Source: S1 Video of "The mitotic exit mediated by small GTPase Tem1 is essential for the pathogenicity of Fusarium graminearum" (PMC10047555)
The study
The authors delete, tag and mutate FgTem1, a small GTPase whose yeast counterpart acts in the mitotic exit network, and its candidate regulators in the wheat head blight fungus F. graminearum, and examine growth, cell division and plant infection.

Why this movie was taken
It is part of the basic description of where FgTem1 is in living cells. A hypha expressing FgTem1-GFP (green) is filmed by confocal microscopy. The strain is not stated for the movie; the FgTem1-GFP strain described is the deletion mutant complemented with FgTem1-GFP under its native promoter. No nuclear or other second marker is shown. Three stacked panels show the same field: merge (top), GFP alone (middle, labelled FITC), transmitted light alone (bottom, labelled TD). The printed clock runs from 0.072 to 294.408 s over 70 frames, about 4.3 s apart if evenly spaced. Scale bar 5 µm.

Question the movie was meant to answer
Where is the FgTem1-GFP signal in a living hypha, and what, if anything, happens to its position and brightness over about 5 min?

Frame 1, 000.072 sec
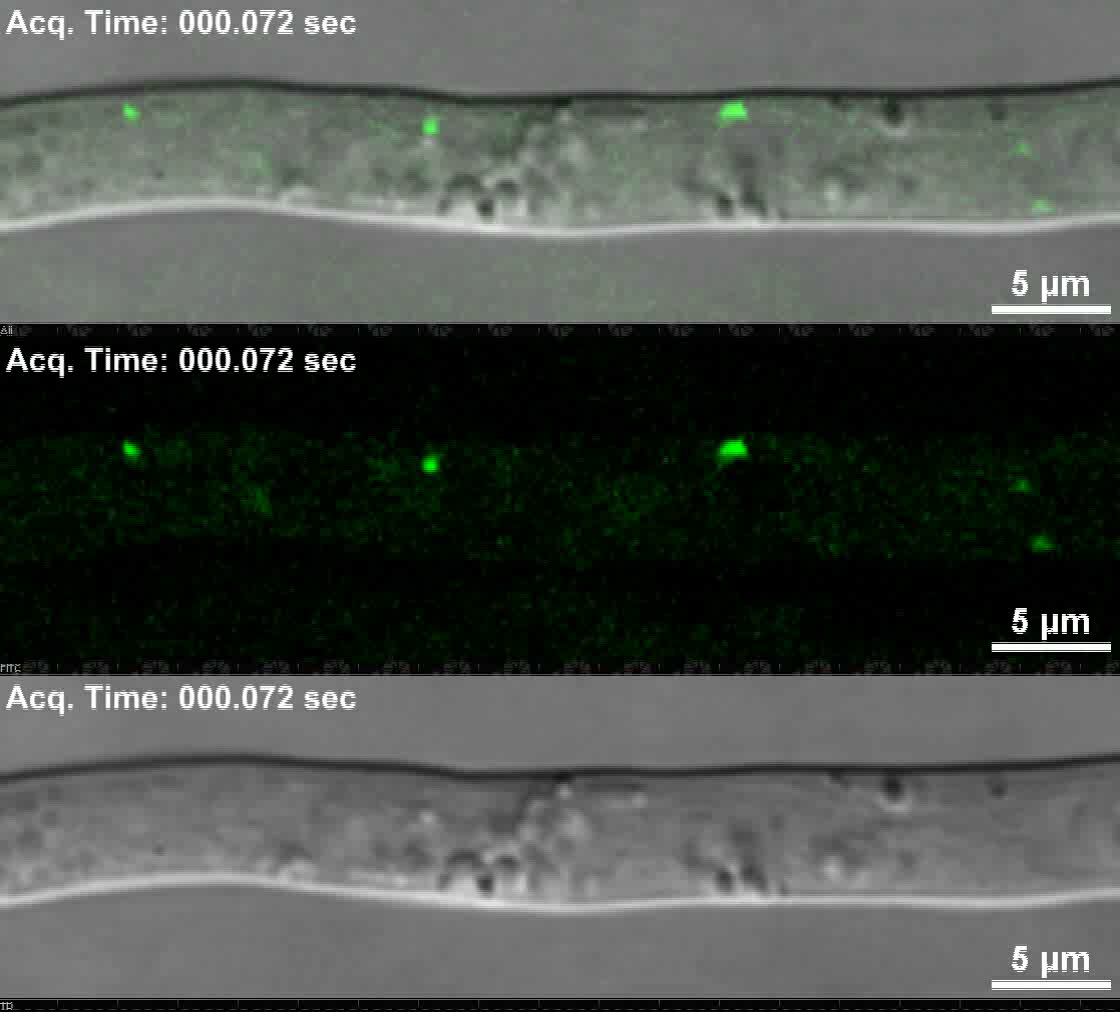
The hypha is a walled tube about 5 µm wide, and no septum is evident in this stretch. Its cytoplasm holds granules and rounded bodies, probably vacuoles and lipid droplets. Fusarium hyphal compartments can hold several nuclei, so mitosis and septum formation must be coordinated along a shared cytoplasm. In budding yeast, Tem1 sits on spindle pole bodies, the microtubule-organizing centres in the nuclear envelope, where its GTP-bound form promotes mitotic exit; the fission yeast counterpart, Spg1, triggers septation. The movie asks where FgTem1 resides and whether that changes within minutes.

At the start, FgTem1-GFP is concentrated in a few compact foci above a faint cytoplasmic haze, with no continuous signal along the cell membrane. Three bright foci lie about 13 µm apart, and a dimmer pair, its members roughly 2.5 µm from each other, follows at a similar interval. That regular spacing suggests one site per nucleus, so these are probably spindle pole bodies, though without a nuclear marker endosomes or other structures remain possible. The broadest focus, just over 1 µm long, could be two unresolved poles, and the dim pair could be the separated poles of one spindle or simply two foci partly out of focus. One frame cannot establish mitotic stage, and GFP reports FgTem1's location, not its GTP-bound state.

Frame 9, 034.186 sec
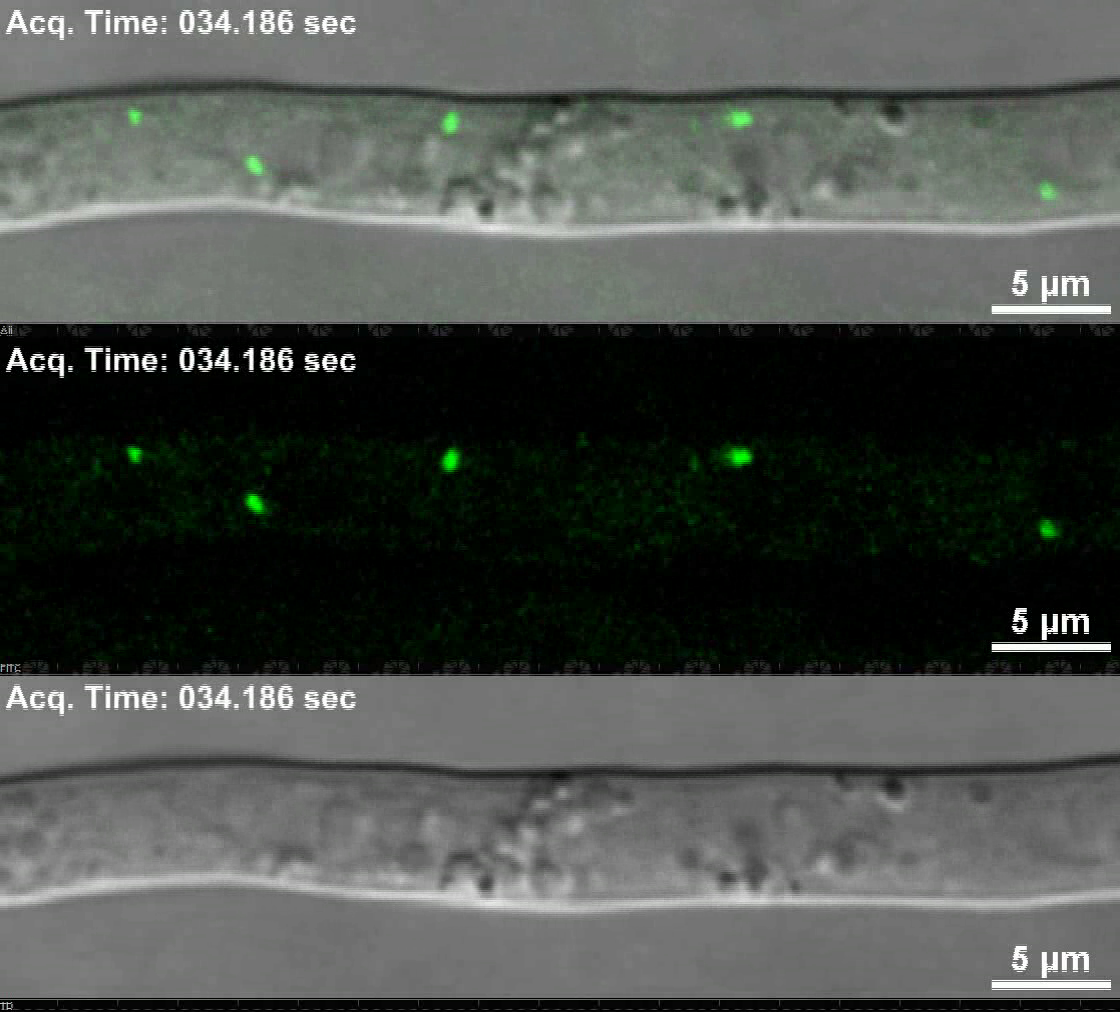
FgTem1-GFP stays on discrete, long-lived bodies that wander slightly rather than spreading or running along the hypha. The middle focus creeps about 0.9 µm while nearby granules hold position, the others wander less, and no step is faster than about 0.2 µm/s. In other fungi, astral microtubules and dynein pull on spindle pole bodies and move the nuclei, which could explain such motion. Early endosomes in other filamentous fungi make long, two-way runs on microtubules (PMC4148197), so this slow wander argues against motile endosomes.

A fifth focus, lying between the first and the middle one and called the second from here on, sharpens about 5.5 µm from the first, from a blurred patch already present at the start, and is bright by 13–17 s. It probably moved into the optical section, though rapid FgTem1 recruitment is possible. It weakens my spacing argument: the 13 µm intervals partly reflected which foci were in plane.

The broad focus, now the fourth, resolves into two touching dots about 0.8 µm apart at 4 and 17 s, then looks more compact by 30 s, as a duplicated pole pair turning in depth might. In the dim pair, the member nearer the lower wall brightens and becomes the fifth focus while its partner fades, without evidence of spindle elongation.

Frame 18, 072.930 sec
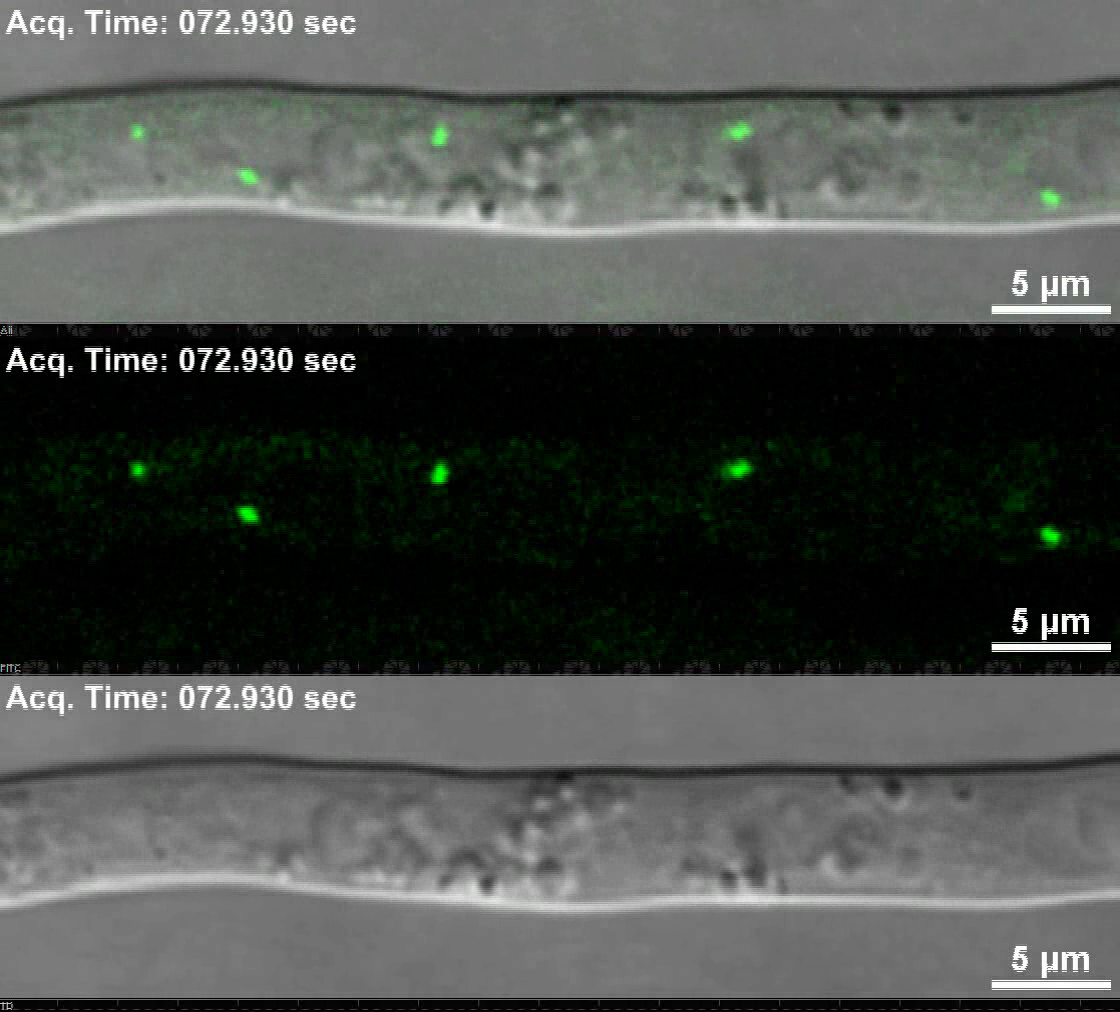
FgTem1 stays docked on the same five bodies, and each body now appears to be moved separately. Four end up 0.5–0.8 µm displaced, all toward the lower wall, while the fifth shifts only about 0.2 µm, and the wall and larger granules hold still. Their timing differs: the middle focus shifts by about 47 s and later backtracks briefly, the first moves mainly between 52 and 64 s, and the fourth only after 60 s. Staggered steps argue against bulk cytoplasmic flow and fit local forces, probably microtubules tugging individual spindle pole bodies.

The fifth's faded partner returns from about 56 s and is brightest at 64 s, about 2 µm away, then blurs into haze. It probably persists and drifts in depth, though brief FgTem1 binding is possible; the pair shows no spindle-like elongation. The first and second foci also dim and recover.

The middle focus looks slightly elongated at 60–68 s, and the fourth lengthens again by 73 s. Side-by-side duplicated poles could explain both, but movement during scanning could also distort such small spots. No septal ring of FgTem1 appears.

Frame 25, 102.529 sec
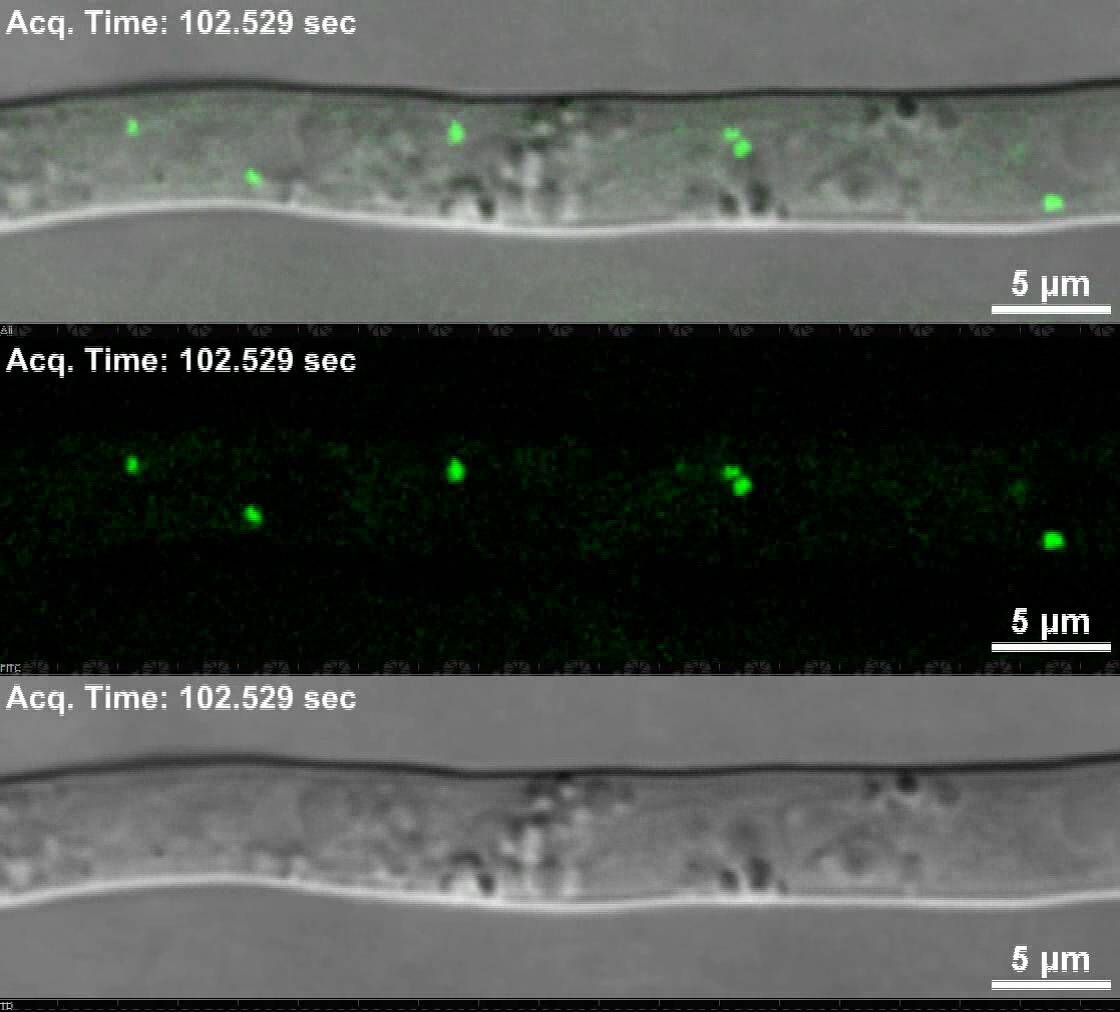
FgTem1 in the fourth focus now clearly occupies two adjacent bodies, supporting the duplicated-pole reading over scan distortion. The focus is elongated along the hypha until about 94 s, becomes lobed by 98 s, and by 102 s is two dots about 0.7 µm apart, lying obliquely across it. The focus was already about that long, so the pair has probably turned, as microtubules pulling on one pole or on the nucleus could make it do, rather than split or elongated as a spindle. Side-by-side spindle pole bodies before mitosis or a very short spindle would both fit.

The diffuse FgTem1 now outlines what its foci may be docked on. It is excluded from rounded compartments roughly 3–3.5 µm across beside the second, fourth and fifth foci, each focus at the compartment's edge. Nuclei with spindle pole bodies in their envelopes would look like this, though vacuoles could also exclude the protein; a nuclear marker is needed.

The other bodies keep FgTem1 while moving independently. The middle focus creeps about 0.6 µm toward the fourth. The fifth swings about 0.5 µm away from the nearby wall at 81 s and returns by 94 s, like a tethered body tugged briefly. Its dim partner remains a haze about 2.5 µm away.

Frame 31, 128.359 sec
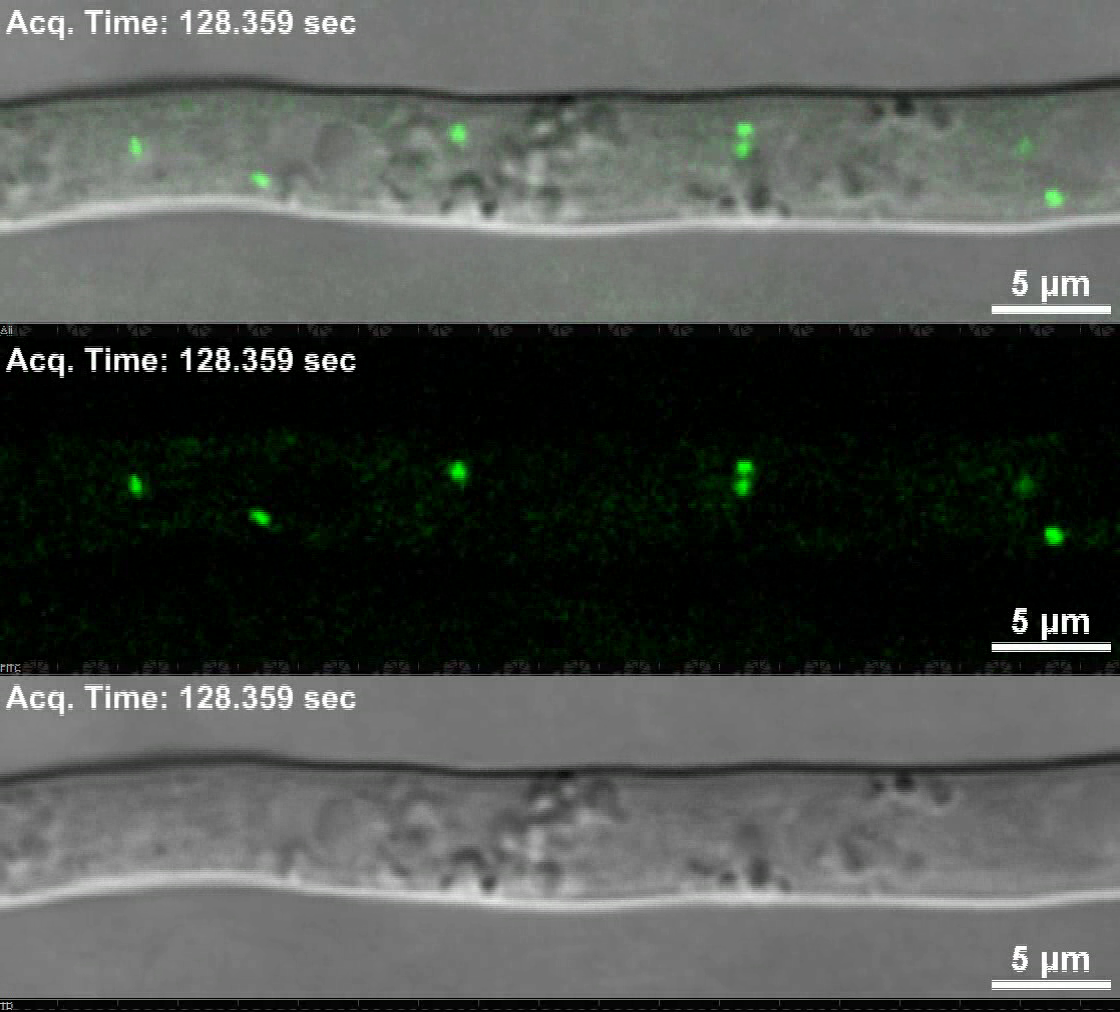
FgTem1 remains bound to both members of the fourth pair as the pair turns, strengthening the view that two neighbouring bodies rotate together rather than separate. The dots go from an oblique orientation to lying almost straight across the hypha, with their spacing mostly 0.8–0.9 µm. It reaches about 1.1 µm at 124 s but is back near 0.8 µm at 128 s, too brief for a lengthening spindle and easily explained by tilt. The turn is uneven: the pair swings part way, tilts back at 115 s, then lies crosswise from 119 s. Microtubules pulling unequally on paired spindle pole bodies or their nucleus could cause this; a short spindle is still possible.

The first focus drifts about 0.8 µm across the hypha in small steps while the middle focus shows little net change, again suggesting local forces. The second elongates obliquely from 119 s, perhaps another unresolved pair. The fifth's dim partner strengthens at 111 s, sharpens at 124 s about 2 µm away and blurs again, so movement in depth still seems likelier than FgTem1 loss.

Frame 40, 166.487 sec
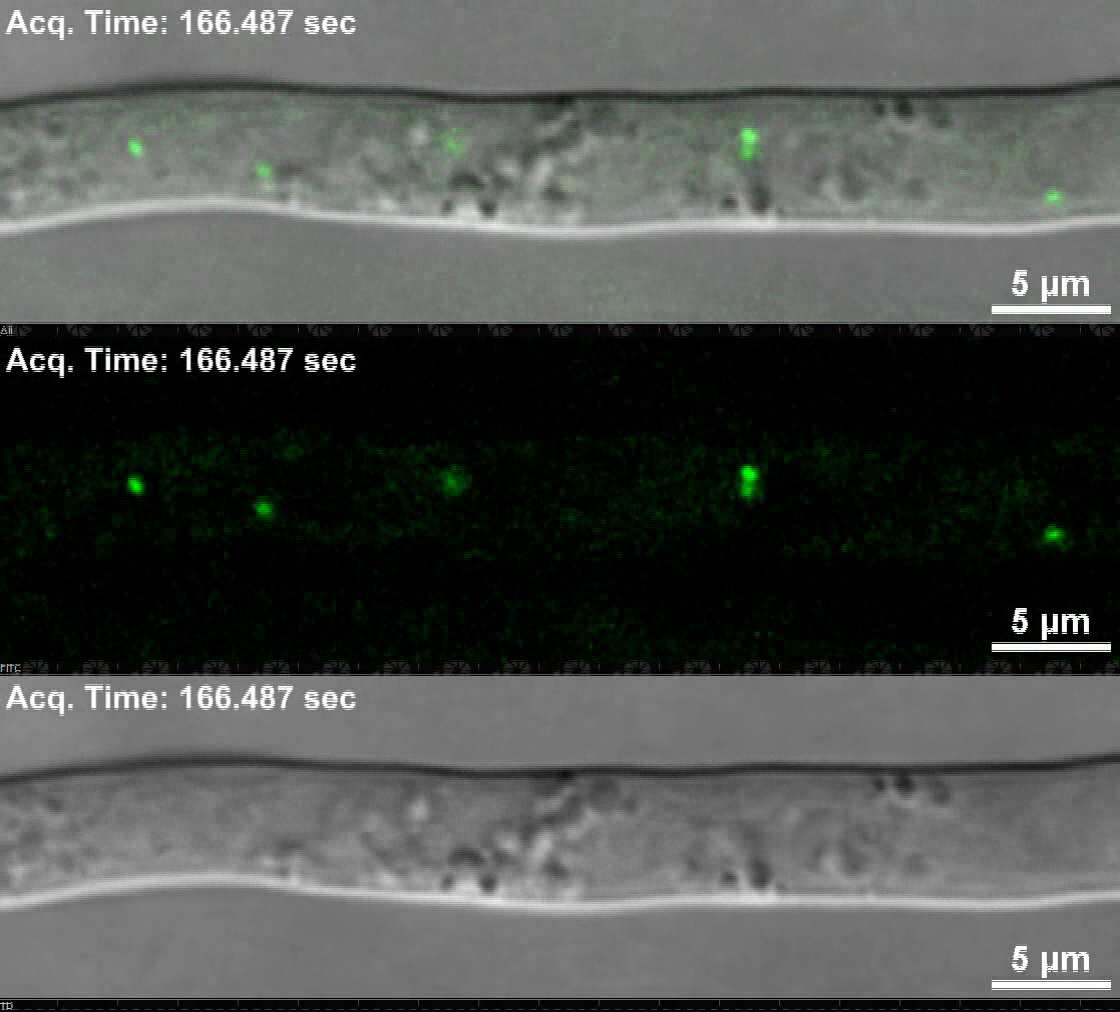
FgTem1 stays localized to its bodies, but several now seem to be moving in depth independently of one another. The middle focus elongates across the hypha at 137–141 s, dims at 145 s, and from 154 s is a round haze just over 1 µm wide. Release of FgTem1 should dim a focus without widening it, so drift out of the optical section is likelier, though partial loss is possible. The first focus blurs at 145 s and is sharp again by 154 s, while the wall keeps its contrast and the fourth pair stays bright, which argues against one focus shift or uniform bleaching.

The fourth pair tilts at 145–154 s and returns crosswise, still about 0.7 µm apart: it rocks without elongating, so no anaphase is visible. The fifth focus dims abruptly at 158 s without moving in plane and partly recovers by 166 s, which bleaching cannot do. Its partner, distinct until 154 s, is lost from view by 162 s, and the second focus is dimmer at 166 s. A faint patch about 3 µm from the first focus sharpens at 133 s, so further FgTem1 bodies probably lie outside the section. A coordinated mitotic release is not supported.

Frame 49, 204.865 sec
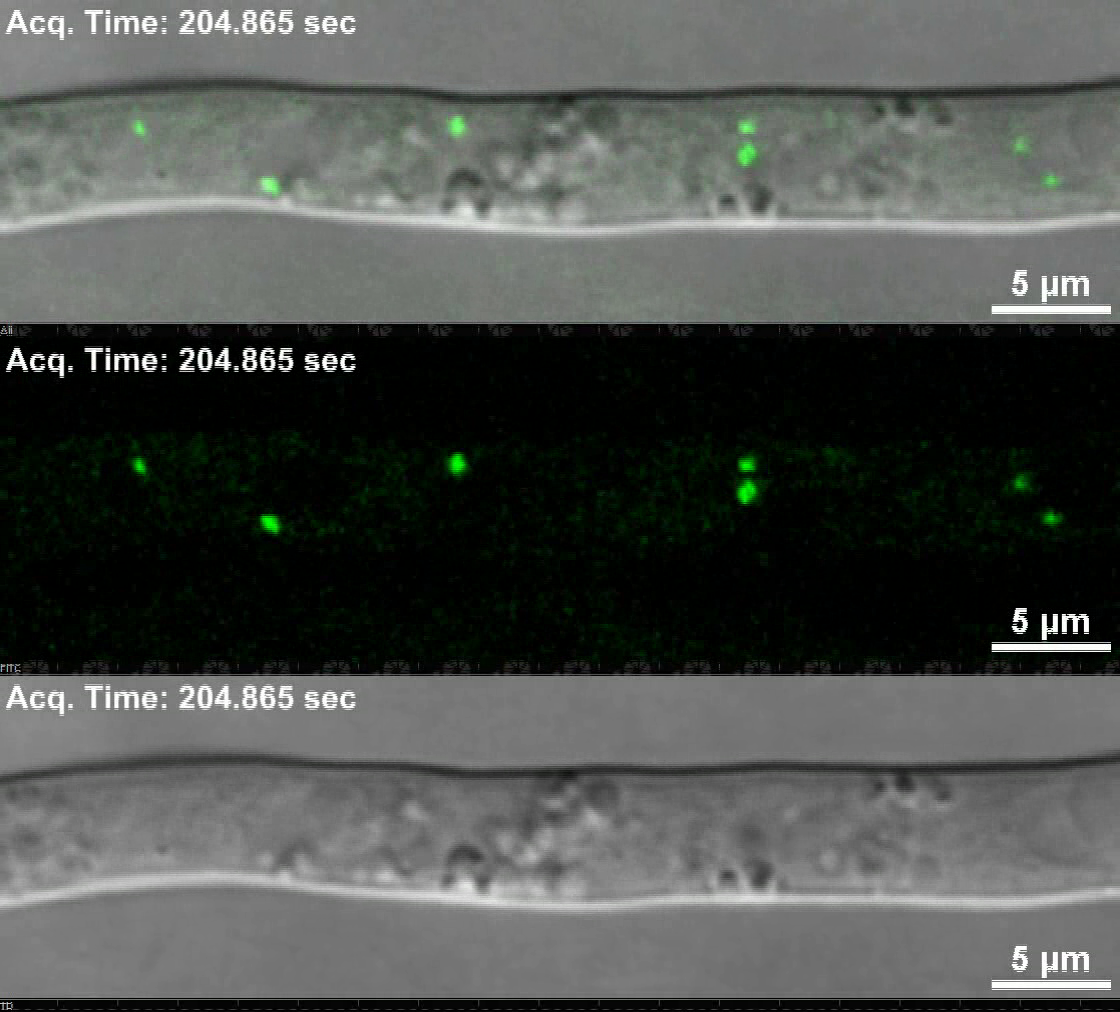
FgTem1 remains on both members of the fourth pair, whose projected spacing now increases. They stay about 0.7–0.8 µm apart until about 188 s, apart from a brief reading near 1.0 µm at 184 s, then reach 1.0 µm by 192–196 s and 1.2 µm by 205 s, still crosswise. The member nearer the upper wall does most of the moving. This weakens my view that the pair only rotates: a short spindle could be lengthening, or paired bodies may be pulled apart. A pair tilted in depth and swinging into the optical section would look similar, so anaphase is not established.

The middle focus re-forms from its haze between 171 and 188 s and ends about 0.8 µm across the hypha, supporting drift in depth over FgTem1 release. The second recovers its brightness and moves about 0.6 µm toward the opposite wall, while the first jumps roughly 1.2 µm across after 196 s. Opposed, staggered moves again fit local pulling. The fifth's partner reappears by 188 s, about 2 µm away, so uniform bleaching does not explain its disappearance.

